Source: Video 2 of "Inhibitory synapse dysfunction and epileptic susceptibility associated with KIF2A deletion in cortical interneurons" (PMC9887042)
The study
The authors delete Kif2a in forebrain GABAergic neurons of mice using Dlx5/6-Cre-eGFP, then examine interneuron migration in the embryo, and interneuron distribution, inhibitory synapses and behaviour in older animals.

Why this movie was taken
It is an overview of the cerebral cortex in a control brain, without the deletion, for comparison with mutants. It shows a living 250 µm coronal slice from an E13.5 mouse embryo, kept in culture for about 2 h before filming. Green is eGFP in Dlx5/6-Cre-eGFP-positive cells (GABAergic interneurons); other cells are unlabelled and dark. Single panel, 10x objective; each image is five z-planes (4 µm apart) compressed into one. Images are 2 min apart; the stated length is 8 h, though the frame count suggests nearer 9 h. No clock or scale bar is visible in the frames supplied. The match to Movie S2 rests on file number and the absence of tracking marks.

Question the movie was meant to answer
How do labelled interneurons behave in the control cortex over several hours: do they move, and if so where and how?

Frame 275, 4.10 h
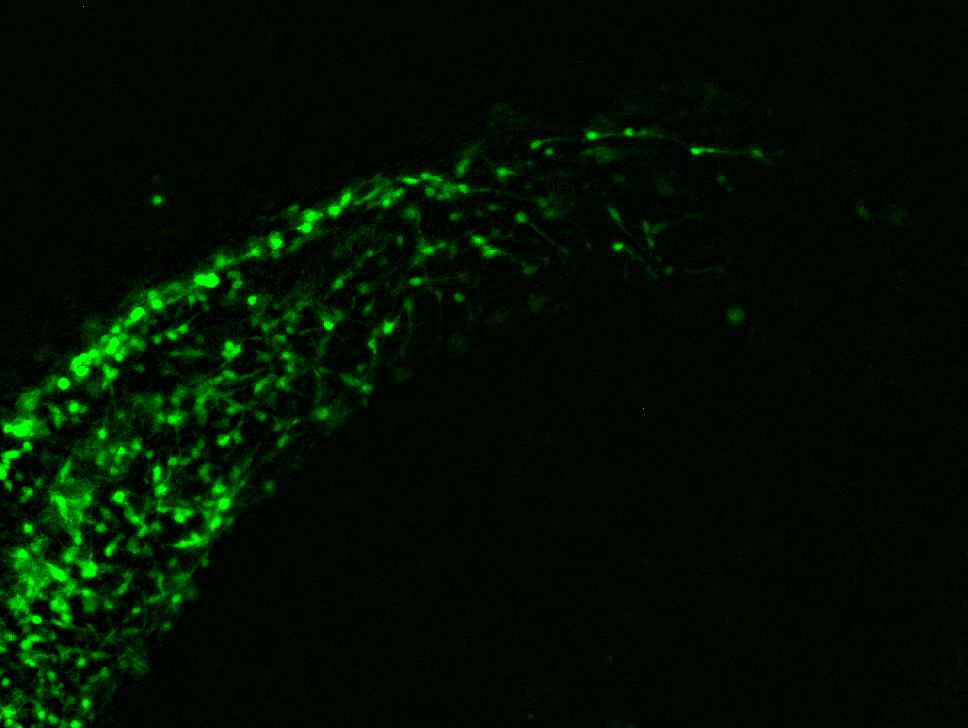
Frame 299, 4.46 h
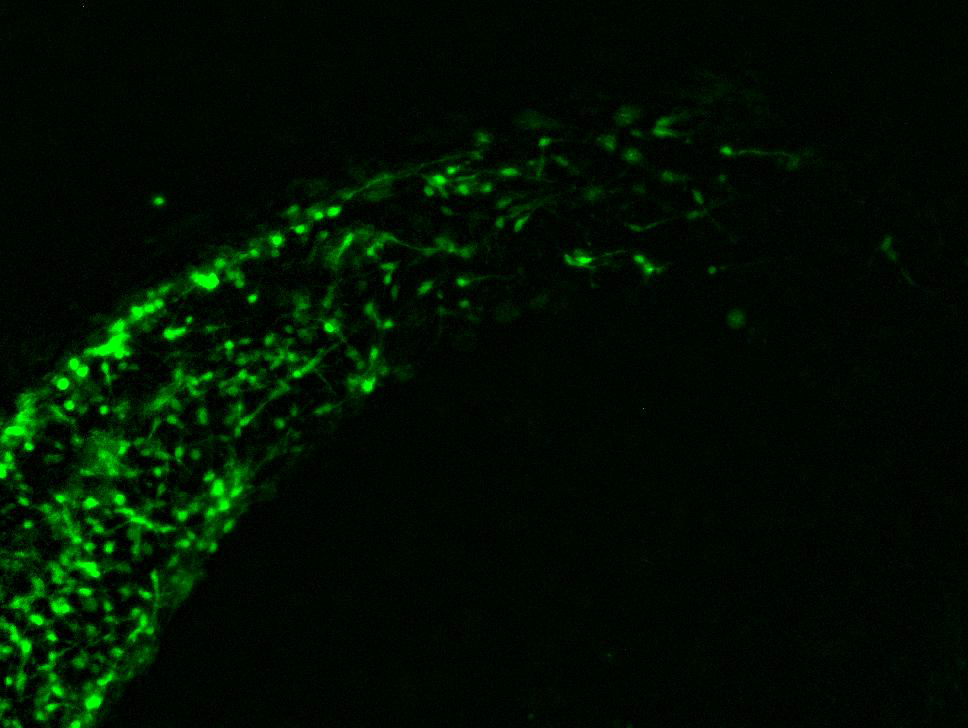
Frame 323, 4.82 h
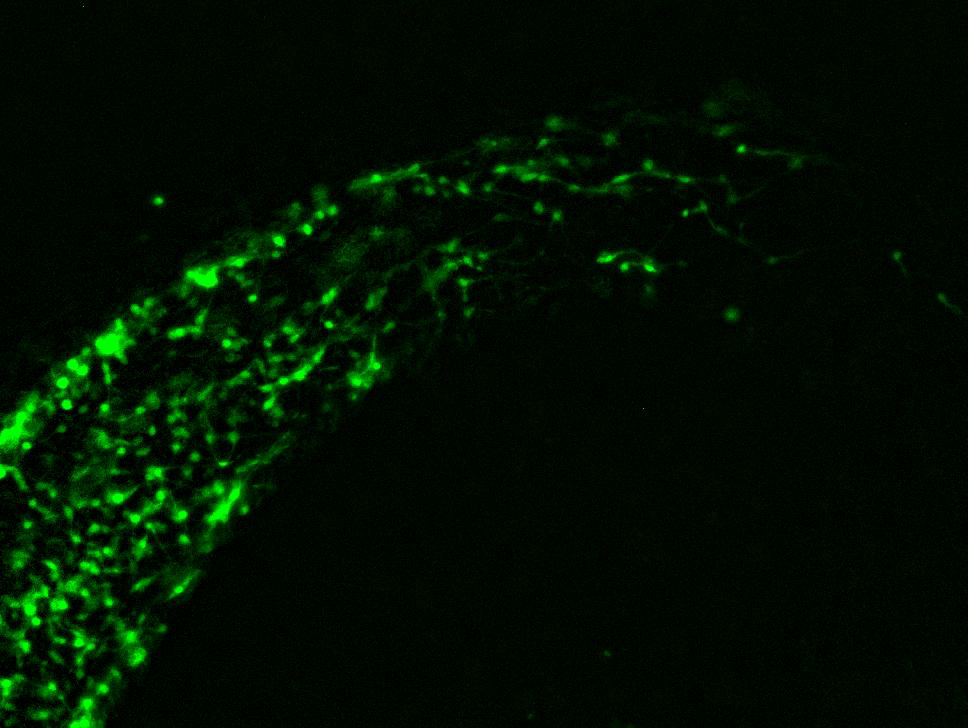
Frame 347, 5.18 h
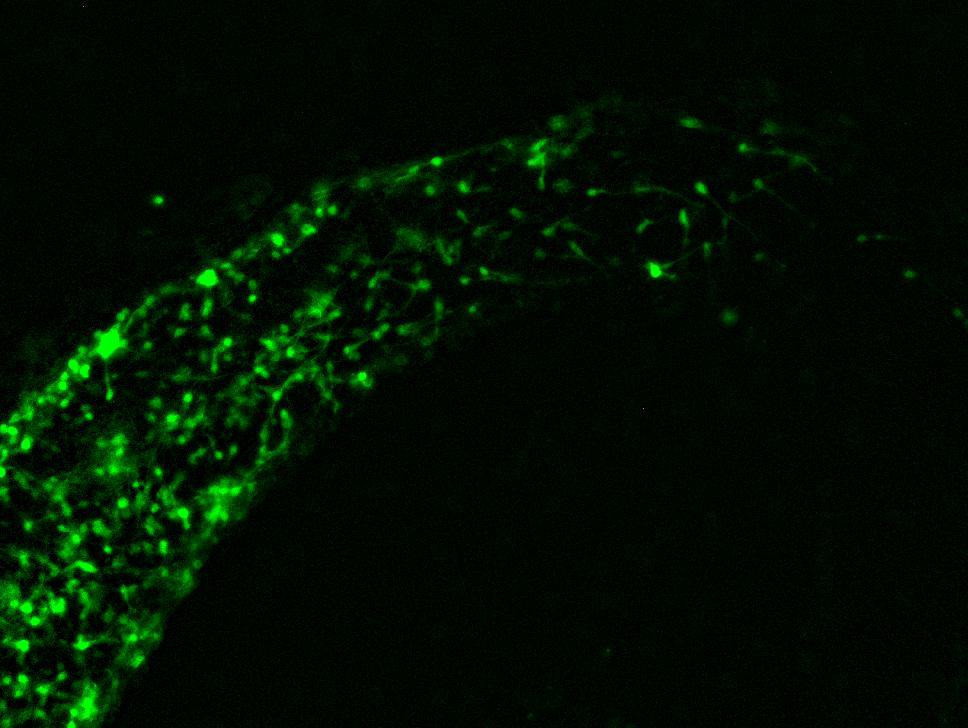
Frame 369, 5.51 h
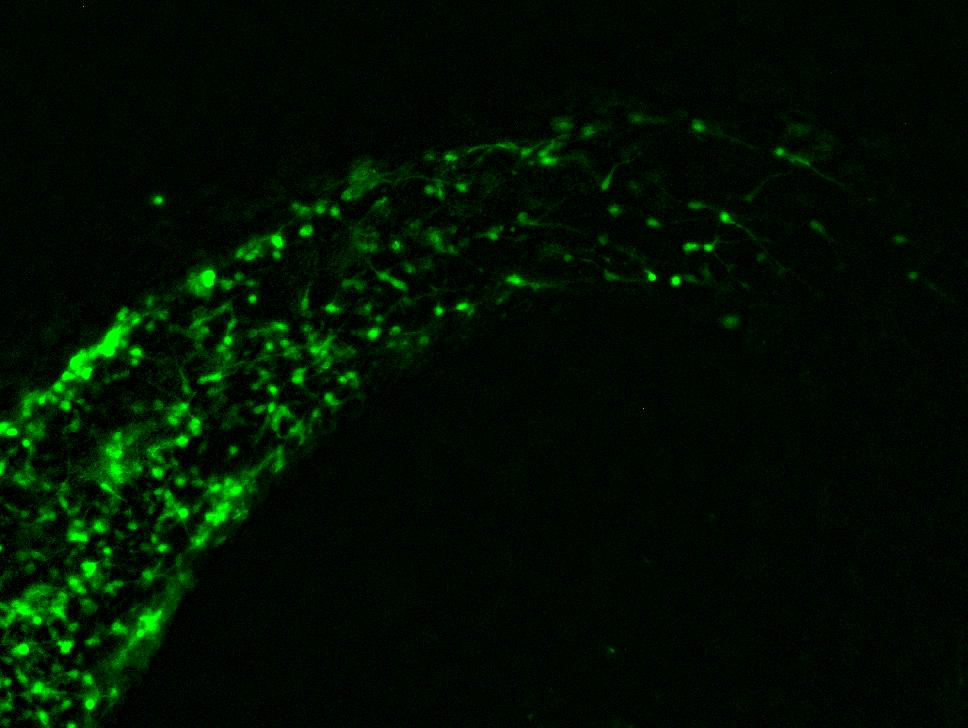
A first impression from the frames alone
The deep dorsal tier seems to be founded by cells that dropped from the superficial stream. Seen: around 4.3-5.0 h a small group of somata lies deep in the dorsal wall, well ahead of the main lateral fan. Cells seen diving from the superficial stream at 3.8-4.1 h contribute to it. By about 5.5-5.7 h an inner row and an outer row are separated by a sparser space. Known: superficial and deep streams are usually described as two routes entering from the ventral side. Inference: at the front the deep route may be seeded locally from above and only later joined by the lateral deep stream.

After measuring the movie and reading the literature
First deep cells mostly came from above
In one brain slice, three of the four inhibitory neurons in the first deep cluster of the upper cortex had come down from the surface stream and one had come through the middle of the wall; inward dives like these were already known.

Interneurons enter the embryonic cortex from below in a superficial and a deep stream. The reader proposed that, at the dorsal front, the deep tier is started by cells dropping from the superficial stream. The decisive tests (whole-depth 3D tracking, labelling superficial cells only, a second slice) cannot be run on these data. What follows is four cells in one slice, traced by eye at two- to three-frame spacing and in every frame of the crossing that mattered.

The observation holds. A tight cluster sits at about three-quarters of the wall's depth around frames 292-345, with four cells when clearest. Three of the four trace back to the superficial stream. Cell A leaves its lower edge near frame 168 and slides obliquely down. Cell F leaves a superficial clump near frame 222 by a similar path. Cell D2 drops almost radially from the superficial row after frame 244 and keeps its course through a crossing. The fourth, G, counts against the idea: the authors' own orange track in Movie S3 ends in this cluster and stays mid-wall until about frame 271. None of the four came along the deep margin. Of two further early deep cells, P1 dives but is blurred before it does so, and E rises into focus in place.

The stronger claim, a tier seeded locally from above, is only partly supported: one of four dropped nearly overhead. Lateral cells were already deep only 50-100 px behind. One diver stayed at mid-depth, one cluster cell climbed away, and an earlier mid-depth cell also moved up. The sparser band between rows at frames 366-385 is not empty and is gone by frames 501-535.

Movie S3 is the same slice rotated and the mutant movie starts with its deep population in place, so there is no replicate. The stack spans about 16 µm of a 250 µm slice, so unseen arrivals are possible. The time axis is insecure.

The paper describes two streams and plots one lateral dive to the deep margin, but the passages read do not discuss exchange between tiers; Fig S2 was not viewed. Inward dives toward the ventricle, tangential movement there and return are published for the same reporter at about E16 (PMC1950908), and an early preplate cohort precedes the intermediate-zone cohort (PMC3401901). Best reading: known inward migration, briefly prominent at the front because the superficial stream is ahead. The cause of diving, the cells' later fate and generality are untested.

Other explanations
1. Multidirectional dispersal with no special founding role for the superficial stream. For: G mid-wall, D1 stopping at mid-depth, one cluster cell and one earlier cell climbing. Against: 3 of 4 cluster cells are superficial. With four cells this is hard to separate from the main explanation. About 20%.
2. Cells came along the deep margin (the reader's refutation). Against: 0 of 4. For: lateral cells already deep at x about 510-530 before the cluster formed, and close behind it. About 3%.
3. Appearance by focus. Five planes at 4 µm steps span about 16 µm of a 250 µm slice. For: E rises into focus in place and P1 is blurred before f150. Against: A, F and D2 could be followed continuously while descending. About 5% as the main cause, but it limits completeness.
4. Identity swaps at contacts. D2 was checked frame by frame; A and F at two- to three-frame spacing. Swaps inside the cluster do not change which cells entered it. About 2%.
5. A slice-culture effect on cells leaving the superficial stream: cannot be excluded from one slice.

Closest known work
Nearest, opened: PMC1950908, Dlx5/6-eGFP slices at about E16. Same: interneurons dive inward past the cortical plate toward the ventricular zone; 13.7-24.3% of cells move ventricle-ward depending on zone; some then move tangentially in the ventricular zone, others return. Differs: later age, and the passages read do not ask who first populates the deep tier at the front. It cites Nadarajah et al. 2002, 'Ventricle-directed migration' (not opened).
PMC3401901 (opened): an early (E12) cohort at preplate level, then a larger E13-15 cohort in the intermediate zone; stream choice is discussed as made on entering the cortex. The superficial lead fits; local switching is not addressed in the passages read.
PMC12290092 (opened): E14.5 live slices; Dnmt1 loss increases exit from the superficial stream into the cortical plate. Same: leaving that stream. Differs: mutant emphasis and a plate destination.
PMC7642122 and PMC6373371: abstracts only, not opened.
Left as new: only the timing, namely that 3 of 4 cells in one early deep cluster at one E13.5 front came from the superficial stream.

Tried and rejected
Automated linking with crossing counts: tracks fragment and miss visible dives, so its near-zero counts (between frames 151 and 535: 2 lateral entries, 1 down, 1 up) are used neither for nor against. Video_3 as a replicate: same recording. Video_4 as a test: deep population already present. My first backtrack of G to an earlier deep lateral cell at (530,272), which would have made it a deep-route cell, was replaced by the authors' mid-wall track into the cluster. Colour extraction of the peach and navy tracks was contaminated by similar colours; the dark green one is clean enough only for about frames 181-291, and all contain stray points. A waypoint-guided check gave contrast of at least about 30 grey levels along A, F, D1, D2 and P1 (background sd about 0.9), but it follows my own waypoints, and its single steps of 12-23 px reflect capture of neighbours, so it is not independent.

